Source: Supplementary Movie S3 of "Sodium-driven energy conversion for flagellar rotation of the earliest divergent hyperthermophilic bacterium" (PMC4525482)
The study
The authors examine the flagellar motor of Aquifex aeolicus, a bacterium that grows best at 85 °C. They put its stator genes, motA and motB, into an Escherichia coli strain that lacks its own motA and motB and cannot swim, and test motility. The stator is the membrane ion channel that drives the flagellar rotor.

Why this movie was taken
It is one of a pair of E. coli recordings at different temperatures (Movie S2 at 22 °C, this one at 45 °C). The cells express A. aeolicus MotA with the single substitution A225D, plus the chimera MotB2-AE (N-terminal transmembrane part from A. aeolicus MotB2, C-terminal periplasmic part from E. coli MotB). Single panel, no fluorescent marker; the image looks like phase contrast, but the method for this movie is not stated. The bright curved and straight features are not identified in the paper. No clock or scale bar is visible in the frames supplied; frame interval and scale are not stated.

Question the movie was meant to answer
How, if at all, do these cells move at 45 °C, and does it differ from room temperature?

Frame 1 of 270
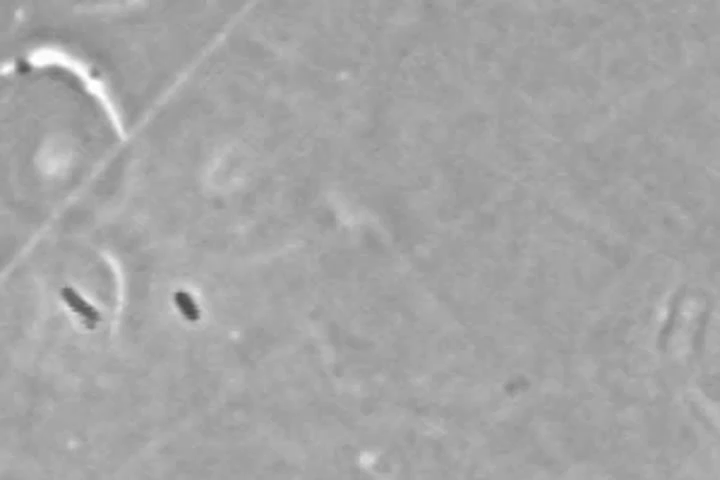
The E. coli in this field have their own flagella, rotors and switch, but the stators that power them are borrowed. In E. coli, several stator units ring the rotor, and each is an ion channel built of MotA and MotB. In the current model, ions passing through make a ring of MotA subunits turn around a MotB pair (PMC10659934), which drives the rotor, while MotB's periplasmic part grips the peptidoglycan and holds the unit in place. Here an A. aeolicus channel carrying MotA A225D must push an E. coli rotor, and the chimera's E. coli periplasmic part probably lets it anchor in the host wall. Since the parent strain cannot swim, directed swimming would mean that this hybrid couples ion flow to torque. Recording at 45 °C asks whether a stator from an 85 °C organism works better when warmer.

Two short, dense rods lie near each other in focus, one longer and perhaps nearer division; fainter bodies may be cells at other depths. The flagella are too thin to see. The longer rod has a comb-like edge, which could be video interlacing catching it in motion, whereas its neighbour's outline is smooth. One frame cannot separate swimming from Brownian jitter, drift or tethered rotation, so motor function is still undetermined. A working stator should produce sustained runs along the cell's long axis, independent of neighbouring cells.

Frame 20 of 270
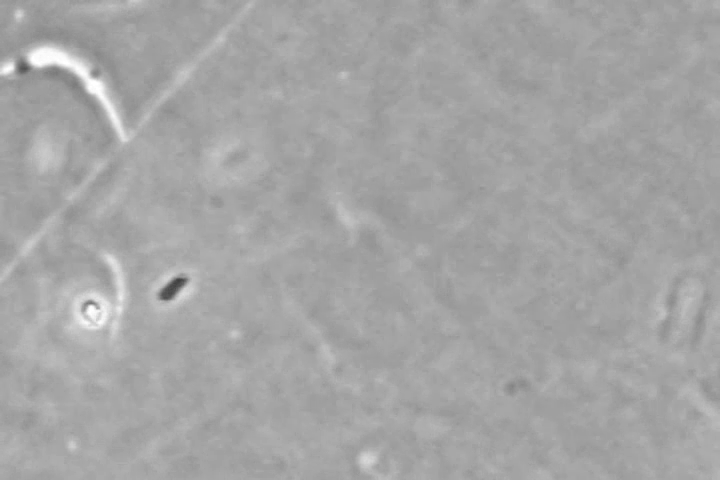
Both E. coli rods are now turning over in three dimensions but going almost nowhere. The shorter cell tips end-on twice, about eight frames apart, and between those moments its long axis sweeps round always in the same sense; it ends only about two thirds of a body length away. The longer one rotates in the focal plane, then tips upright, seen end-on with a bright halo. They turn out of step, so stage movement or bulk flow does not explain it, and a blurred body nearby also changes shape, perhaps a third cell at another depth.

Hybrid stators driving a few flagella, or poorly bundled ones, could spin cells this way without a run, and a one-way sweep is what a motor would give. Brownian tumbling, quicker in warm, less viscous medium, remains possible because the frame interval is unknown. Neither cell clearly pivots about one end, so simple tethering is not evident.

The whole field is unchanged until about frame 7, probably repeated frames rather than paused motors. Contrary to my earlier note, the shorter rod also has a slightly stepped edge, so that difference means little.

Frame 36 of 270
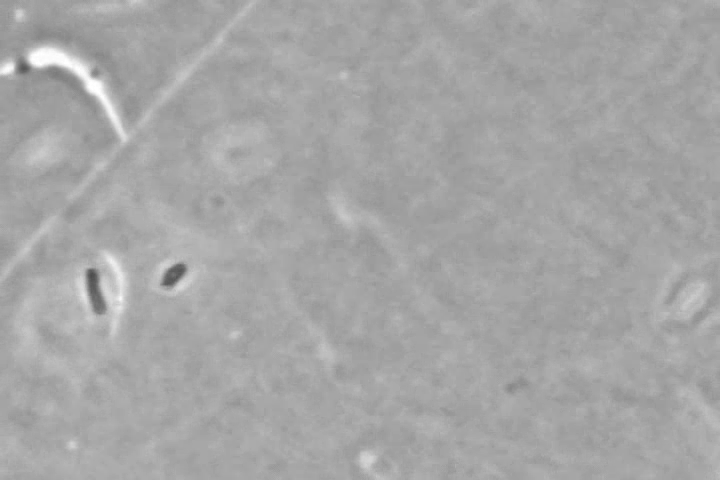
The shorter E. coli cell keeps rolling over in one direction, which favours torque from the hybrid stators. Its axis sweeps round, tips end-on at frames 26 to 27, lies flat again and sweeps on, about nine frames after it was last end-on, and every measurable step since about frame 11 has had the same rotational sense. Brownian turning would step both ways, so this looks like a cell driven round a wide wobble by off-axis flagella, although the frame rate is unknown.

The longer rod comes down from end-on through oblique views to lie flat, then swings across the focal plane. Its swing reverses, which suits either diffusion or a rotor switching direction. When flat, it turns about its middle, which further weakens tethering by one end. Both centres shift less than a body length, so neither cell starts a run. The defocused bodies also change shape, so several are probably turning cells. If the stators are working, their torque is probably not yet reaching a coordinated bundle able to push a cell forward.

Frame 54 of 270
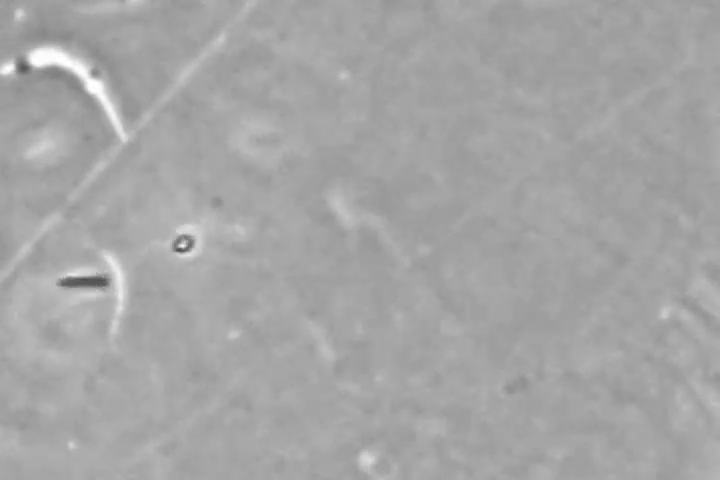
Both E. coli cells keep tumbling through large angles without starting a run. The longer rod swings past upright in the focal plane, tips end-on and lies flat on a new heading within about nine frames. If the recording is near video rate, that takes roughly a third of a second, whereas diffusion usually needs seconds to turn a rod this size so far. That would favour torque from the hybrid stators, but the unknown frame rate leaves this conditional.

The shorter cell's regular roll continues. It is end-on at about frames 37, 46 and 53, eight to nine frames apart as before, and between these poses its axis still sweeps almost always in the same sense. Diffusion would not be expected to keep one direction over several rounds, so a motor-driven wobble is the better explanation. The cell also creeps about one body length in one direction while its axis keeps changing. The longer cell takes a different, shorter path, so uniform flow is unlikely, but local flow, diffusion or poorly directed flagellar thrust could explain the creep. Propulsion by a stable bundle would follow the long axis, which this does not.

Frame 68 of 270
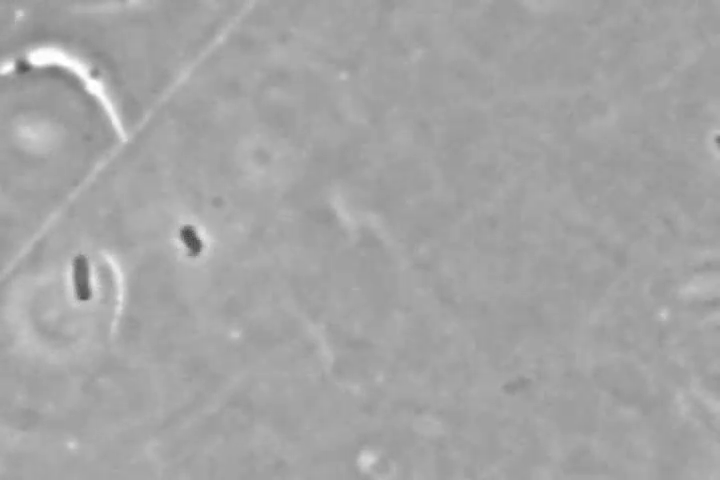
The shorter E. coli cell goes on rolling. It goes from end-on to flat, then about eight frames later is end-on and flat again on nearly the same heading, its axis sweeping in the same sense as in every earlier round. Steady torque from one or a few off-axis flagella would bring a cell back through the same orientations, so the hybrid stators are probably turning this cell. The last round is shorter, end-on again after about six frames with a partial reversal, so rotor switching or a change in torque may be interrupting the rhythm.

The longer cell tips end-on, comes down through an oblique view and swings toward perpendicular to its starting heading. Both centres hardly move, so the shorter cell's earlier creep has stalled, which argues against persistent flow. Defocused bodies also change shape, suggesting more turning cells, but a faint rod farther away keeps its heading and may be a stuck cell.

A dense body now appears at the far edge of the field, absent two frames earlier. It is probably another cell arriving, and its path may show whether any cell in this population swims.

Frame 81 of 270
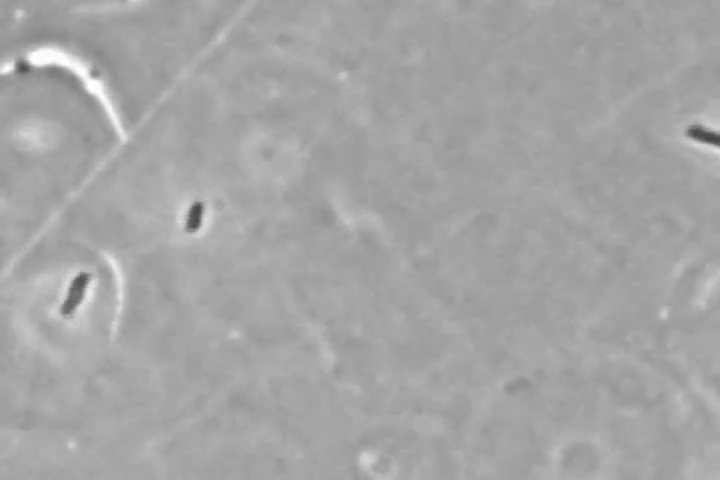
The shorter E. coli cell shows the first hint of directed thrust. After tipping end-on and coming back down, it advances about three-quarters of a body length in a nearly constant direction, and for the last few frames its long axis lies close to that path, rocking from side to side. In swimming E. coli, off-axis flagellar thrust and body counter-rotation give such a wobble, so a few flagella driven by the hybrid stators may be pushing weakly. The creep I called stalled has therefore resumed. It is still too short to count as a run, and diffusion could explain it.

The longer cell tips up, lies flat again and turns steadily through about 70° in six frames, drifting slightly the opposite way, which argues against uniform flow. The newcomer moves in slowly, roughly end-first, but its heading also rocks. Part of it remains outside the field, so swinging and propulsion cannot yet be separated. The faint distant rod keeps its place, consistent with a stuck cell.

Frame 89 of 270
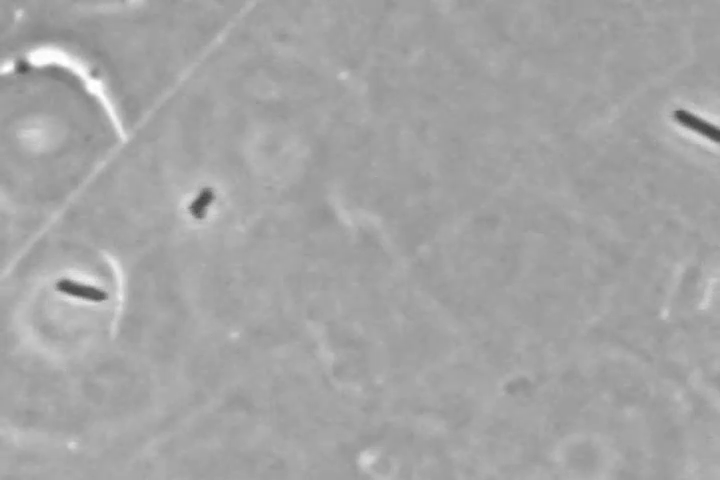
The shorter E. coli cell now gives the best evidence so far for a working motor. Its axis goes from nearly upright to oblique and back with a period of about four frames, through two similar rounds, while its centre creeps on by about half a body length. The path follows the average heading of this rocking, as expected if off-axis flagella wobble the body while pushing it weakly forward. Brownian turning would rarely repeat so neatly, so the hybrid stators are probably delivering torque. The period is about half the one I noted earlier, so motor speed may vary or coarse sampling may hide the true rate.

The longer cell turns one way by about 75°, slowing at the end, with its centre almost fixed. That suggests torque without net thrust, although one swing could be diffusion. The newcomer protrudes further, but its heading steepens and then partly returns, so propulsion is still unproven. The faint distant rod stays put.

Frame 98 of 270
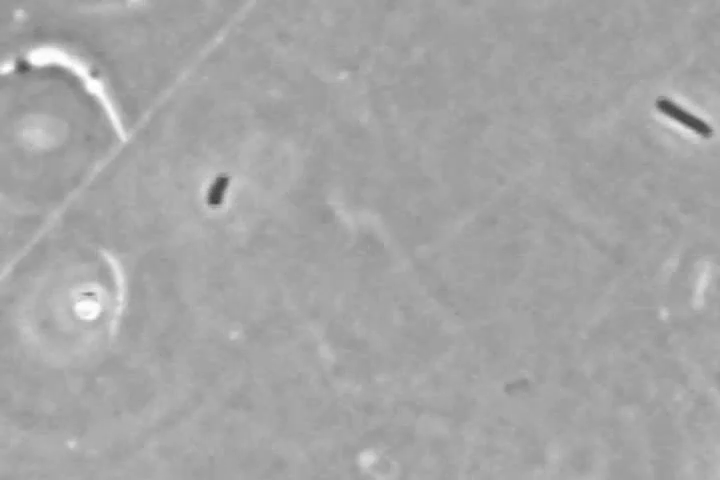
The newcomer now gives a second hint of directed thrust. Its whole body has entered the field, so its centre can be followed: over the last five frames it creeps about a fifth of a body length end-first, near its long axis, while its heading steepens by about 20° and swings back. That combination suits weak propulsion with wobble, although the distance is still within reach of diffusion.

The shorter cell keeps rocking between oblique and nearly upright and advances another half body length or so in the same direction, strengthening the case for hybrid stators delivering torque. Its oblique headings now recur about every three frames, so its wobble is much quicker than the eight-to-nine-frame roll it showed while it was going nowhere, and close to the limit that single frames can resolve.

The longer cell swings about 50° in three frames, mostly by moving one end, hesitates, then continues the same way and tips end-on. It appears twice in one frame, probably blended from two moments, so frame counts are a poor clock. The swing could be motor-driven or a brief contact at the quieter end; it yields no run.

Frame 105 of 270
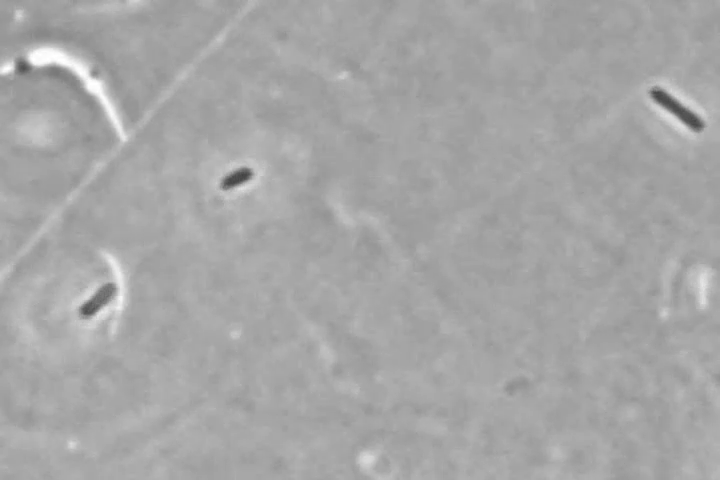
The newcomer now repeats its wobble while advancing, which strengthens the case for thrust from the hybrid stators. Its heading steepens by about 15° and swings back, much as in the last interval, as its centre moves another fifth of a body length or so, still end-first and close to its long axis. Diffusion would not be expected to keep this direction over two intervals, though the distance is small.

The shorter cell leans over, returns to nearly upright after three frames, then leans further until its axis lies close to its path. It advances about two-thirds of a body length on a heading different from the newcomer's, so uniform flow explains neither. The rocking period keeps varying, perhaps through changing torque or uneven frame timing.

The longer cell stays nearly end-on, then drops flat, sweeping about 70° in two frames with little displacement. That abruptness suits flagellar torque without coordinated thrust, but Brownian turning remains possible. The faint rod stays put. No cell has yet made a sustained run.

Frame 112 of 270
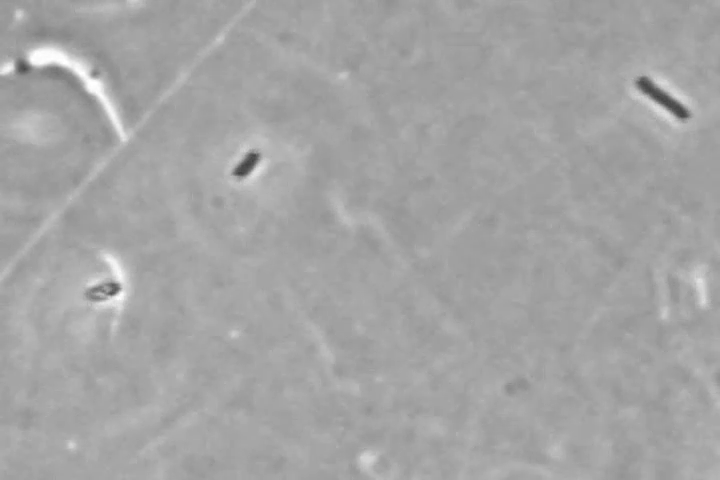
The newcomer now makes the clearest case that the hybrid stators deliver thrust. It advances another quarter of a body length end-first, almost exactly along its long axis, while its heading steepens by about 20° and returns for a third time. Its wobble comes round about every seven to eight frames. Persistent direction with a recurring wobble is what weak flagellar propulsion would give, and diffusion explains it less easily, though this remains a creep rather than a run.

The shorter cell gains about half a body length along its average heading on a different course, so uniform flow still fails. It swings 30° to 40° between single frames and back again, so its present wobble lasts only two to three frames; the true rate could be faster still and hidden by the sampling. The slower roll it showed earlier, with smooth intermediate poses, was a different regime.

The longer cell turns about 35° around its middle, slowing steadily, then tips out of the focal plane with almost no net travel. If its motors are active, their flagella are probably not bundled to push. The faint rod stays put, as a stuck cell would.

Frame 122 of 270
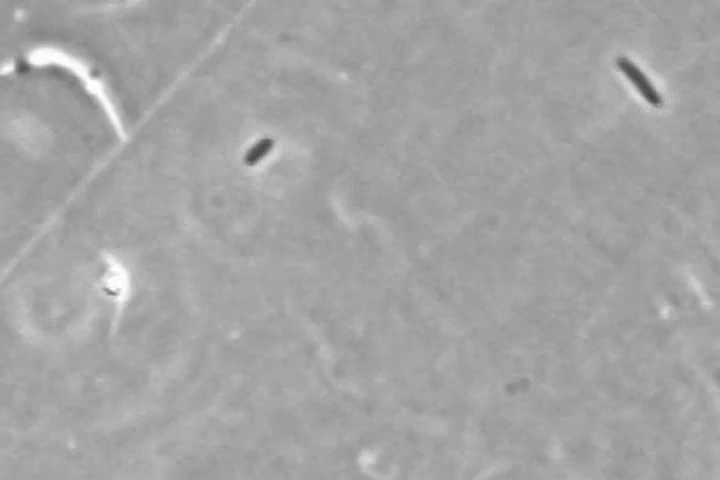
The hybrid stators are probably powering a slow, wobbling swim in two of the three cells. The newcomer advances nearly half a body length end-first, its largest gain so far, while its heading steepens by about 25°, largely returns and starts to steepen again. The shorter cell also gains about half a body length along its average heading and rocks by 20° to 30° about every two to three frames, through four rounds. The two courses are roughly perpendicular, each following the cell's own axis, which shared flow would not produce and diffusion would rarely keep up.

The wide rocking and slow pace suggest weak or poorly bundled flagella. Perhaps few stator units are engaged at each rotor, but the frames cannot show that.

The longer cell tips end-on, rises only to an oblique pose and is nearly end-on again within about eight frames, shifting only about a third of its length. This could be torque without aligned thrust, rapid diffusion, or contact with the bright strand beside it. The faint rod stays put.

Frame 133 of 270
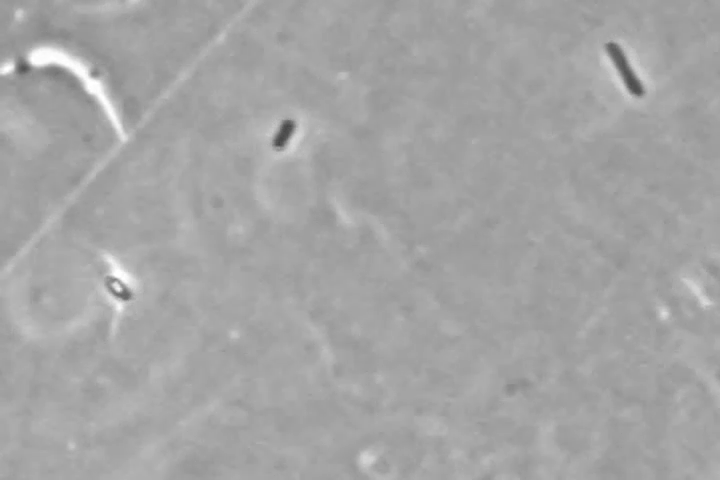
The shorter E. coli cell takes its largest step yet, which makes weak propulsion by the hybrid stators more likely. It advances nearly one body length on the course it has held, while its heading rocks between about 20° and 65° around a mean close to its path. Adding the earlier intervals gives roughly four body lengths of steady progress, more than undirected diffusion would easily produce. At video rate, this would be a few body lengths per second, slower than typical wild-type E. coli, but the frame rate is unknown.

The newcomer gains about a third of a body length end-first. Its heading flattens by about 25° and returns, one smooth wobble over roughly nine frames.

The longer cell rises from oblique to nearly flat, turns, and tips back to a similar oblique pose about seven frames later, its centre nearly fixed beside the bright strand. This return suits a motor-driven wobble without net thrust, perhaps with contact holding the cell, though one cycle cannot exclude Brownian turning. The faint rod stays put.

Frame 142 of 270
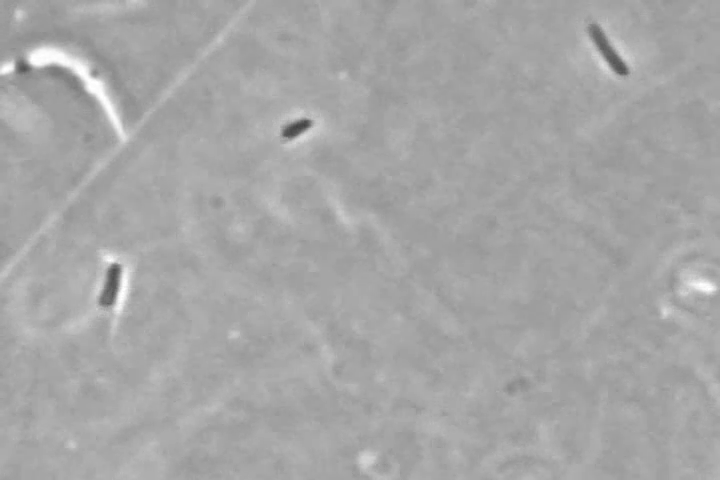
The newcomer repeats its slow wobble while pushing forward, which supports continuous torque from the hybrid stators. Its heading again flattens by about 25° and returns over roughly nine frames, as in the last interval, while it advances about 0.4 body length end-first along its average axis. A recurring wobble tied to progress suits body counter-rotation against off-axis flagella. If frames are near video rate, that is about three turns per second, slower than typical wild-type body rotation, though sampling could hide faster turns.

The shorter cell rocks through about 35° and gains only about half a body length, roughly half its previous pace, so its thrust, if flagellar, is not steady.

The longer cell drops flat, pauses, then swings nearly 100° one way, over half of it within two frames, and ends tilted alongside the bright strand. Its centre moves less than a third of its length. This suits torque without useful thrust, but contact with the strand or Brownian turning could contribute.

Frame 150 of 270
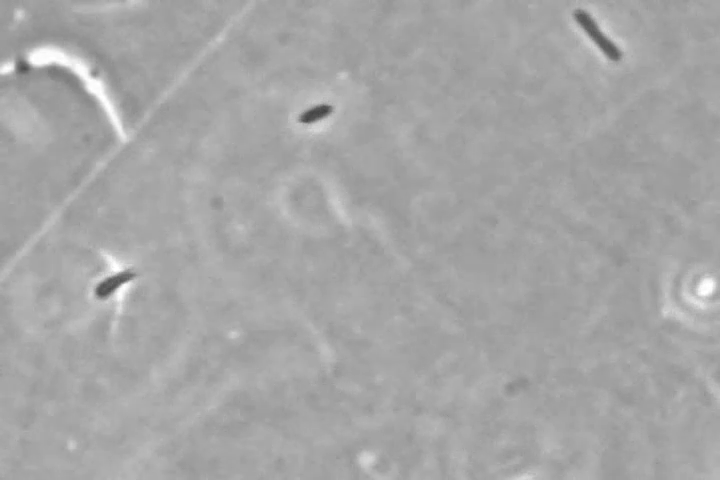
The hybrid stators are probably still driving both slow swimmers. The shorter E. coli cell advances about 0.7 body length on its established course, recovering some of the pace it had lost. Its heading rocks between about 20° and 65°, from shallow to steep and back in five frames and again in three, around a mean close to its path. Uneven thrust from off-axis flagella would explain this, though sparse sampling could hide the true wobble. The newcomer gains about 0.3 body length end-first, its heading flattening by about 15° and returning within seven frames.

The longer cell first turns slightly one way, then reverses and swings about 60° in four frames. One end sweeps across the bright strand while the other shifts little, so the strand does not block it, but a weak hold at the quieter end is possible. Motor reversal or Brownian turning could also explain the swing. A defocused bright body changes from elongated to round and ringed, probably another cell tipping end-on.

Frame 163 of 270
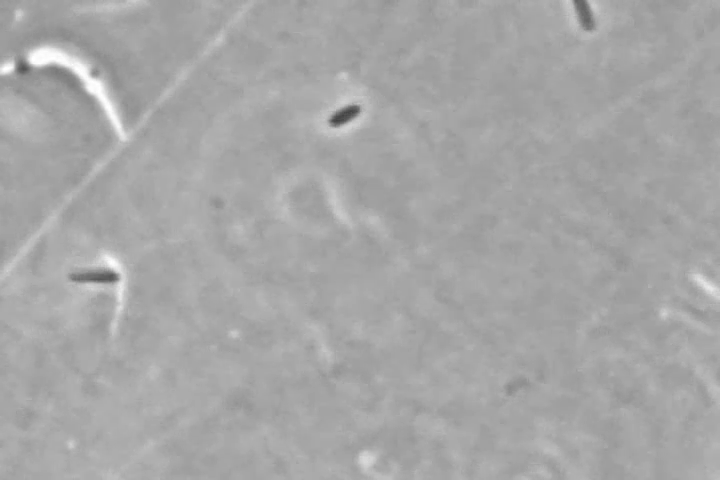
The newcomer's steady progress is the strongest sign that its hybrid stators keep delivering torque. Its leading end has left the field, so I follow the trailing end between matching phases of the wobble. Its heading is steepest about eight frames apart, flattening by about 15° in between, and over that cycle the cell gains about a third of a body length along its axis. The earlier eight-to-nine-frame rhythm therefore persists.

The shorter cell gains about 0.8 body length, more slowly per frame, while rocking through roughly 45°. Its path now lies about 20° off its mean heading, so propulsion is less well aligned with the body, or drift contributes.

The longer cell tips end-on, drops flat, then turns about 90° one way in six frames. The end beside the bright strand moves little while the other sweeps round, which strengthens the case for a weak hold there; motor torque or diffusion could drive the swing. The ringed defocused body becomes elongated again, supporting a cell tipping over.

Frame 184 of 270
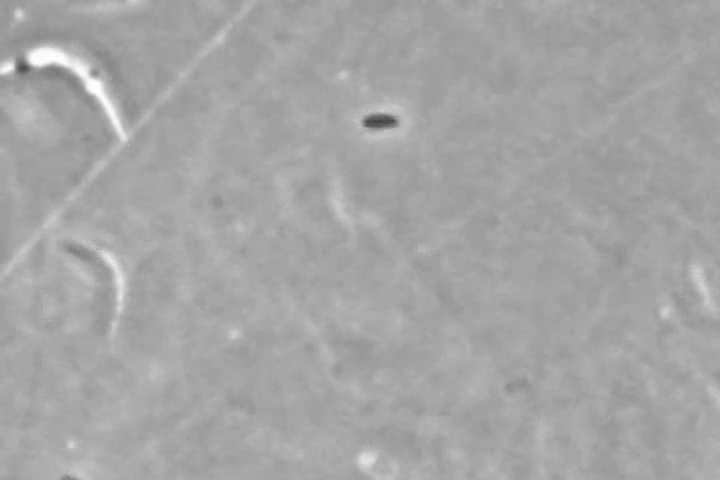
The shorter E. coli cell still looks weakly driven by the hybrid stators, but its thrust loses alignment late in this interval. It gains about 0.9 body length by frame 177, with its heading rocking through about 40° around its path, so propulsion is better aligned than in my last note. Over the next seven frames it slows and slips partly sideways, while its axis swings more widely, through about 65°, and back. The motors are therefore probably still turning the body while their push no longer follows its axis, as if the direction of off-axis flagellar force had changed; drift may contribute.

The newcomer leaves the field end-first, having kept its course and its wobble to the end, which completes the strongest record of directed movement here.

The longer cell turns 90° or more, tips end-on, then becomes bright and ringed before reappearing faint and about half a body length away. It has probably changed depth, which weakens my case for a hold at the strand. Another dense body emerges at a different edge, probably a cell arriving.

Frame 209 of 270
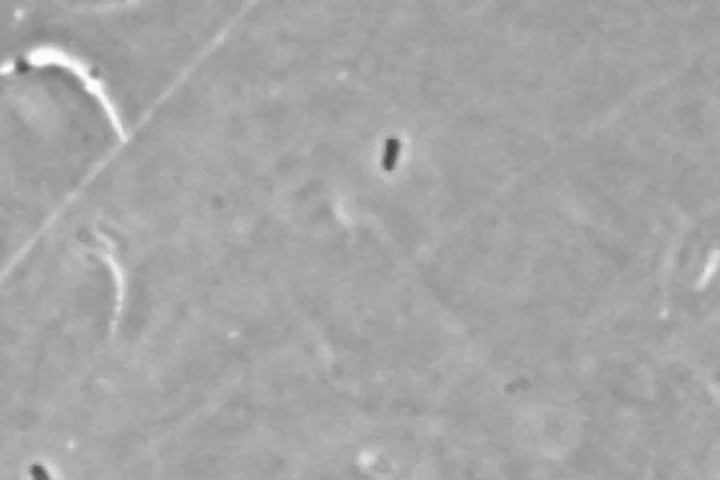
The shorter E. coli cell makes a slow, curved turn while it keeps rocking. Its average heading swings about 60° one way, and around that average its axis rocks by 20° to 40° about every three frames, through eight or so rounds. Its centre gains about one body length in 25 frames, roughly half its best earlier pace, and the path bends the same way as the axis. A rhythm this regular is not expected of diffusion, so the hybrid stators are probably still delivering torque, with weak, off-axis thrust steering the cell round. Three frames per round is close to the sampling limit, so the true rate may be higher.

The blurred body beside the curved strand, probably the longer cell, flares bright and round as if end-on, then lies elongated on changing headings. It stays near the strand, so a weak hold remains possible. At the opposite edge another defocused cell turns gradually through about 50° without travelling. The new arrival protrudes upright and withdraws again every five to six frames while shifting along the edge. That repetition suggests a motor-driven wobble, but propulsion is not yet clear.

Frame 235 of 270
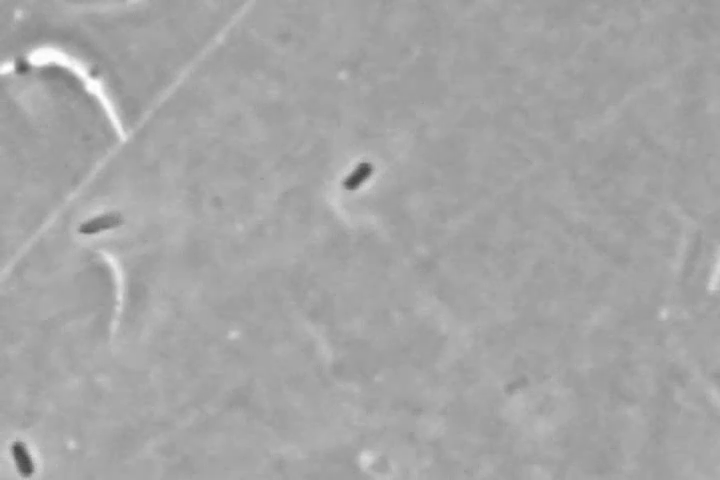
The hybrid stators are probably turning two of these cells steadily, with little of the effort becoming forward thrust. The second newcomer enters fully and repeats one cycle: upright, nearly end-on, flat, oblique, then upright again every five to six frames, through about five rounds, while its centre moves roughly two thirds of a body length inward. Poses that return in the same order at the same interval suit a body wobbling around off-axis flagella, and Brownian tumbling would not repeat like this.

The shorter E. coli cell continues its slow course, gaining about 1.3 body lengths along its path in 26 frames, and still rocks about every three frames. At first it creeps along its nearly upright axis. From about frame 218 the average axis leans over while the path runs 30° or more off it, so thrust is poorly aligned or drift contributes.

The longer cell comes back into focus beside the curved strand and swings roughly 75° between frames 222 and 231, then almost stops. It turns about a nearly fixed middle, which weakens my earlier idea of a hold at one end. The faint rod stays put.

